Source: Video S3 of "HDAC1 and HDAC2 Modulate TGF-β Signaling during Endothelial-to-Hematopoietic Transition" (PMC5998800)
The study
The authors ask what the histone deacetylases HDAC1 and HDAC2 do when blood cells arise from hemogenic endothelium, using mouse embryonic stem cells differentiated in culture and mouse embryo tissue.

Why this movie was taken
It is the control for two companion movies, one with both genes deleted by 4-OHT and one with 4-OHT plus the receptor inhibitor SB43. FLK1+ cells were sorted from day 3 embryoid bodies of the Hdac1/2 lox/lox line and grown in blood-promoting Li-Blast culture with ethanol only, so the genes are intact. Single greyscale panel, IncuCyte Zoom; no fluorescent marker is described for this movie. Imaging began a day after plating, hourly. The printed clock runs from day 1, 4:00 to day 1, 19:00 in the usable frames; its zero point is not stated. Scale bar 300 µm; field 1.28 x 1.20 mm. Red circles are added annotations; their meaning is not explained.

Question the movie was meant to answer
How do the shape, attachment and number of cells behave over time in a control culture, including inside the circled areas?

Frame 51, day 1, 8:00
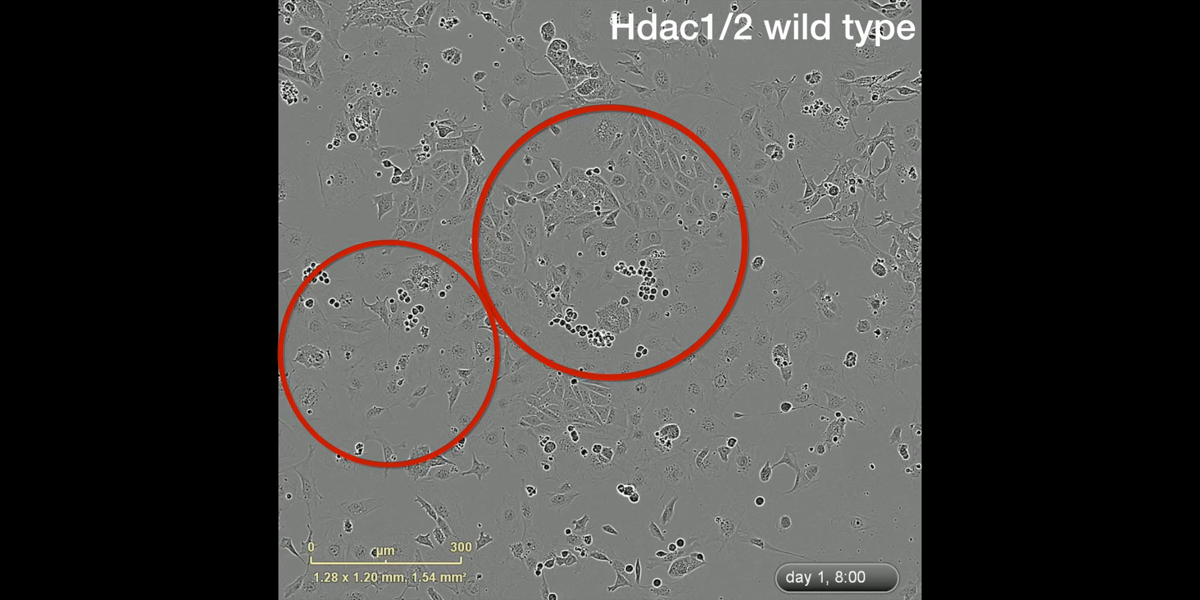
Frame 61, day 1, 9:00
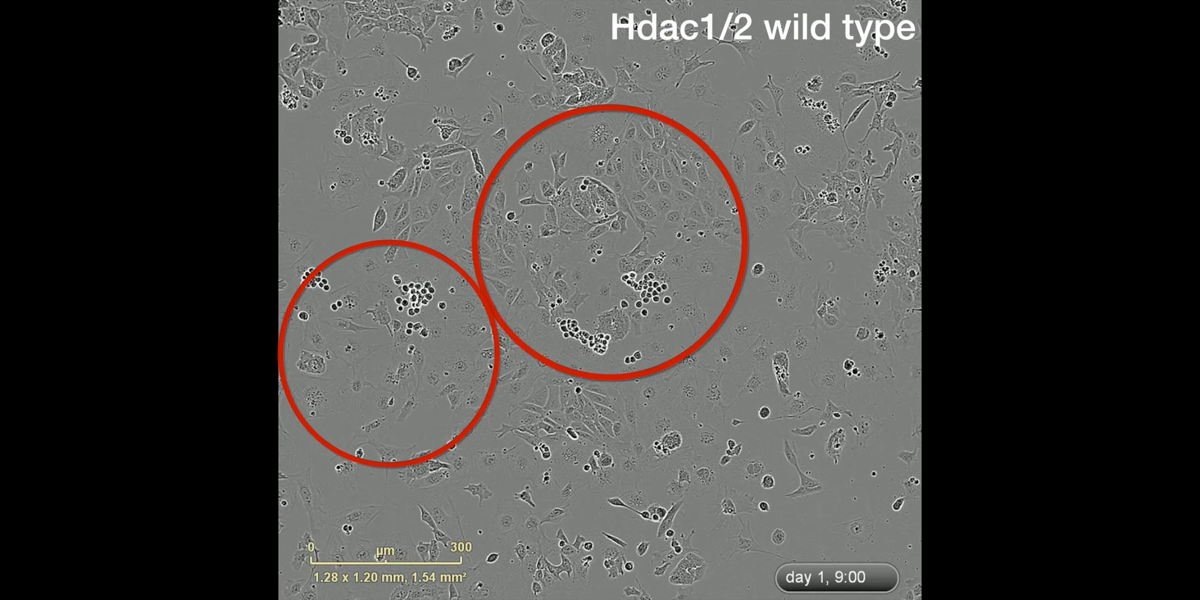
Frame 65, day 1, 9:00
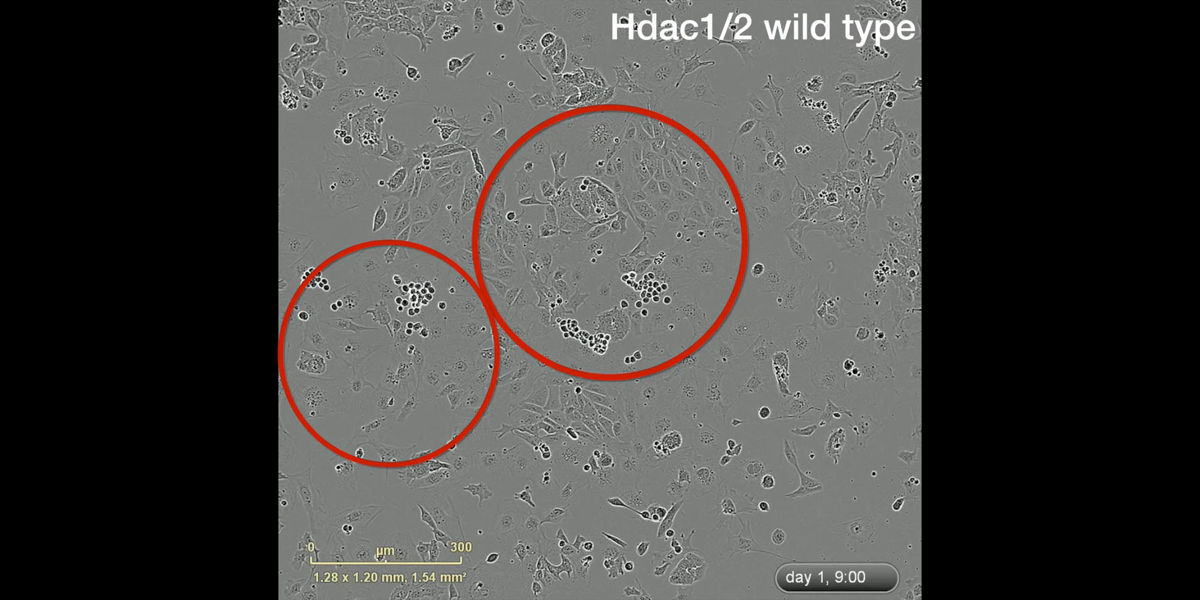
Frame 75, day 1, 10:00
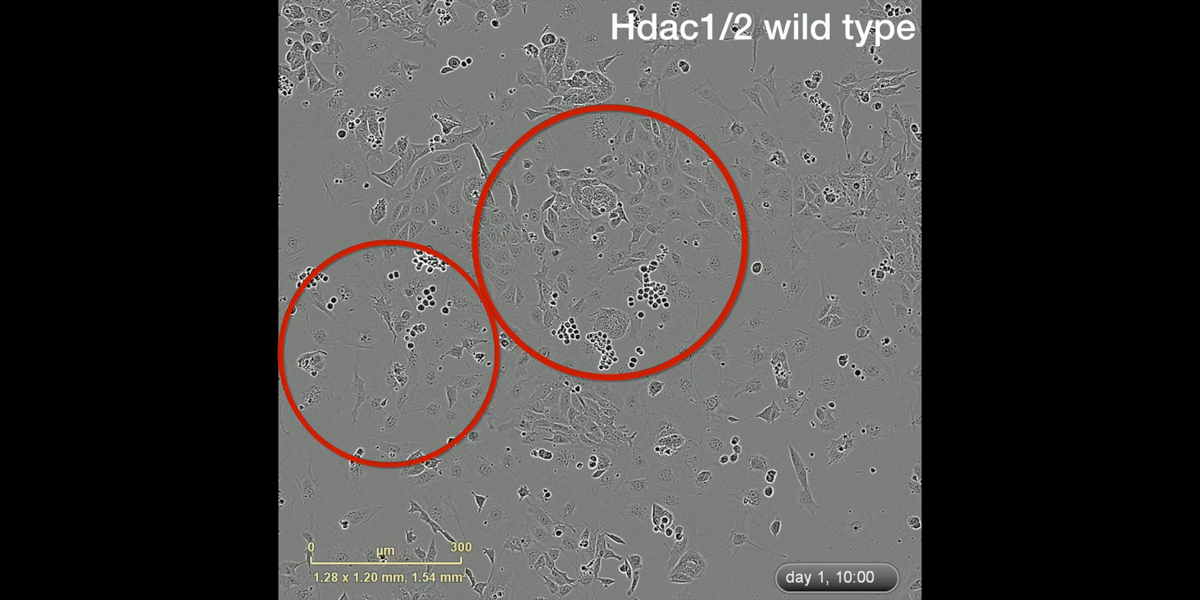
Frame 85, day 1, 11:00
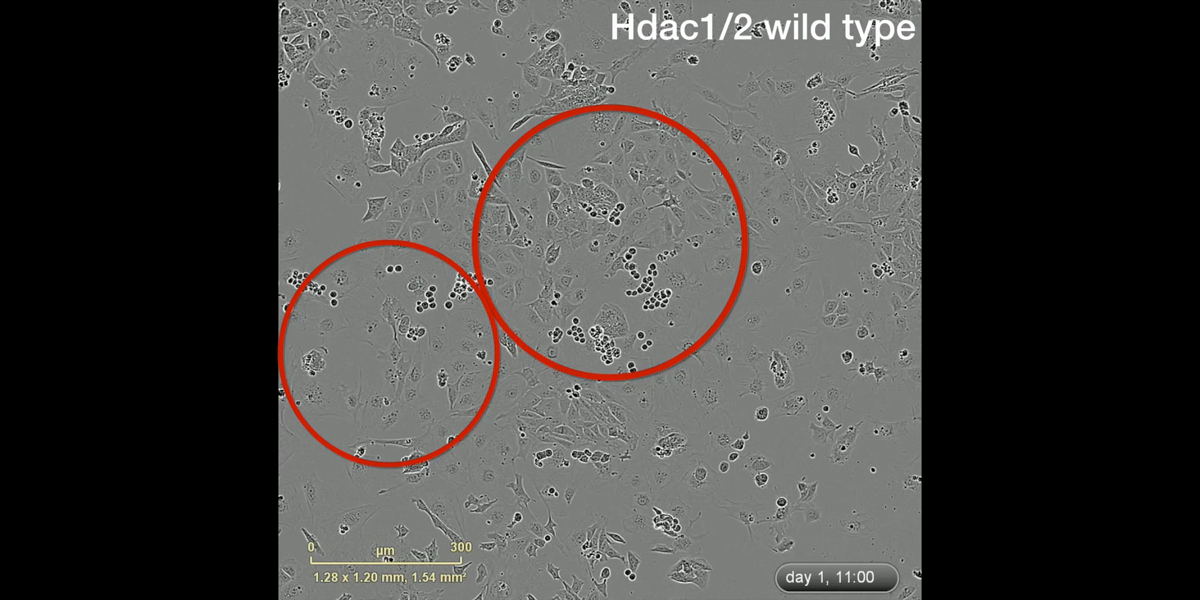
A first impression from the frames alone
About twenty separate round cells appear at a contractile mound within one hour, then leave as a group. The frames show a granular mound with a small refractile knot at 8:00, about twenty smooth, separately outlined round cells over it at 9:00, most of the group about 70 µm away at 10:00 and about 90 µm further at 11:00. A thinner, smaller granular patch is left behind. Division cannot make this many cells from the few nearby in an hour, and no neighbouring group had lost enough to supply them. Two explanations remain. The mound may have unpacked blood-committed cells as a cohort, with the knot as precursor, or a floating cluster may have settled. Collective release would differ from the cell-by-cell endothelial-to-hematopoietic transition usually described in blast cultures. The field-wide count did not rise over that hour, which favours unpacking or settling over new production.

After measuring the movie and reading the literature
Round cells appear together within an hour
Once in a control blood-forming culture, about fifteen extra round cells turned up over one granular patch between two hourly pictures and most then moved off as a group, but the pictures are too far apart to tell whether they came out of the patch or drifted down from the medium.

The cause cannot be tested in this movie: there is no image between 8:00 and 9:00, no focus stack, and no nuclear or blood marker. What can be tested is whether the cells really appeared, and whether a neighbour supplied them.

The appearance is real, but it is one event in one of five movies. The file has 16 distinct hourly images. At 8:00 a granular patch carries a small refractile knot, with about seven round cells nearby; at 9:00 about 22 round cells occupy the area. About fifteen are therefore new, not twenty. A detector gives less, 11 to 20 in the mound box and 17 to 25 in the wider region. After correcting the stage shift, the gain in refractile area is the largest anywhere in the movie: 270 pixels, against 171 for the next. Without correction it is nearly tied at one disc size and second at another. Most of the group then shifts roughly 80 µm in each of two hours, while about seven cells remain, so departure is partial.

No adequate neighbour is seen. The largest losses that hour lie over 600 µm away at the bottom edge and are smaller than the gain. That leaves the patch, hidden cells, or arrival from above. The knot, exact location and smaller patch at 10:00 favour unpacking. Against it, cells hide the patch at 9:00, its measured size fluctuated beforehand and partly recovered by 12:00 on one measure, its granules are finer than cells, and a similar mound persisted 16 hours without unpacking. The new cells look like an already formed, layered, mobile cluster. I put arrival slightly ahead, as inference. Long residence afterwards counts somewhat against free floating. The first reader's use of a flat field count fails, because 222, 206, 233 is too noisy.

There is no clear repeat in four other movies. Largest gains are 7 and 9 cells per hour in mmc6 and mmc7, 16 per two hours in wild-type mmc3 and 13 per step in knockout mmc4. The mmc3 area is crowded, with groups rearranging around mounds. The mmc4 hits were not inspected, so I do not claim the event is specific to wild type.

The paper states budding from cores and floating round cells. Figures 1, 3, 6 and S5 do not show this event. The nearest outside paper opened links hemogenic clusters to progenitor release; the original 2009 study was unavailable. Only the number and speed could be new, and only if unpacking is right. Imaging every few minutes with a nuclear label would decide.

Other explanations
1. The patch unpacked or rounded up as a cohort (about 35%). For: co-location, knot at 8:00, smaller patch at 10:00, no adequate nearby sideways source. Against: patch granules are finer than the round cells and no cell outlines are resolved at 4:00-8:00; one similar mound does not release; patch size fluctuates and partly recovers on one measure.
2. Mixed: nearby cells, hidden cells in or under the mound, some division (about 13%). For: about 7 cells were already near. Against: division alone cannot add about 15 in an hour (established knowledge).
3. Artefact (about 2%). Background 126 throughout, sharpness 8.64 and 8.65, result survives registration, cells persist. The red ring is too narrow (about 16 µm) to hide the group.

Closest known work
PMC5998800 (opened, source): same culture; budding of round cells from endothelial cores is stated; no cohort or hourly event. PMC4993433 (opened), nearest outside paper: HE cells form tight clusters and cluster formation is suggested to be required for release of blood progenitors. What is left as new is only the number (about 15) and the speed (within one hour), and only if unpacking is right. PMC5868988 (opened): same type of ES-cell system; keyword hits were references only. PMC2661201 (Lancrin 2009): tried, not available. PMC7648599 (abstract only): human blast colonies.

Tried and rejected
A first detector failed (a check printed nothing; a check found 2 of about 12 visible cells, then stopped) and was replaced by a halo-ring detector checked on an overlay. Zero shifts in checks were rejected: red ring or camera-fixed pattern dominated, while the 13-14 h images visibly jump about 18 px, as checks recover. Texture measures did not separate the mound from a control mound. Loss of texture just above the cells at 9:00 (SD 23.4 to 8.7, background 8.6) was not used, since the mound may lie beneath the cells. The field count was rejected as too noisy. Three candidate repeats in the main movie were inspected and none matched.

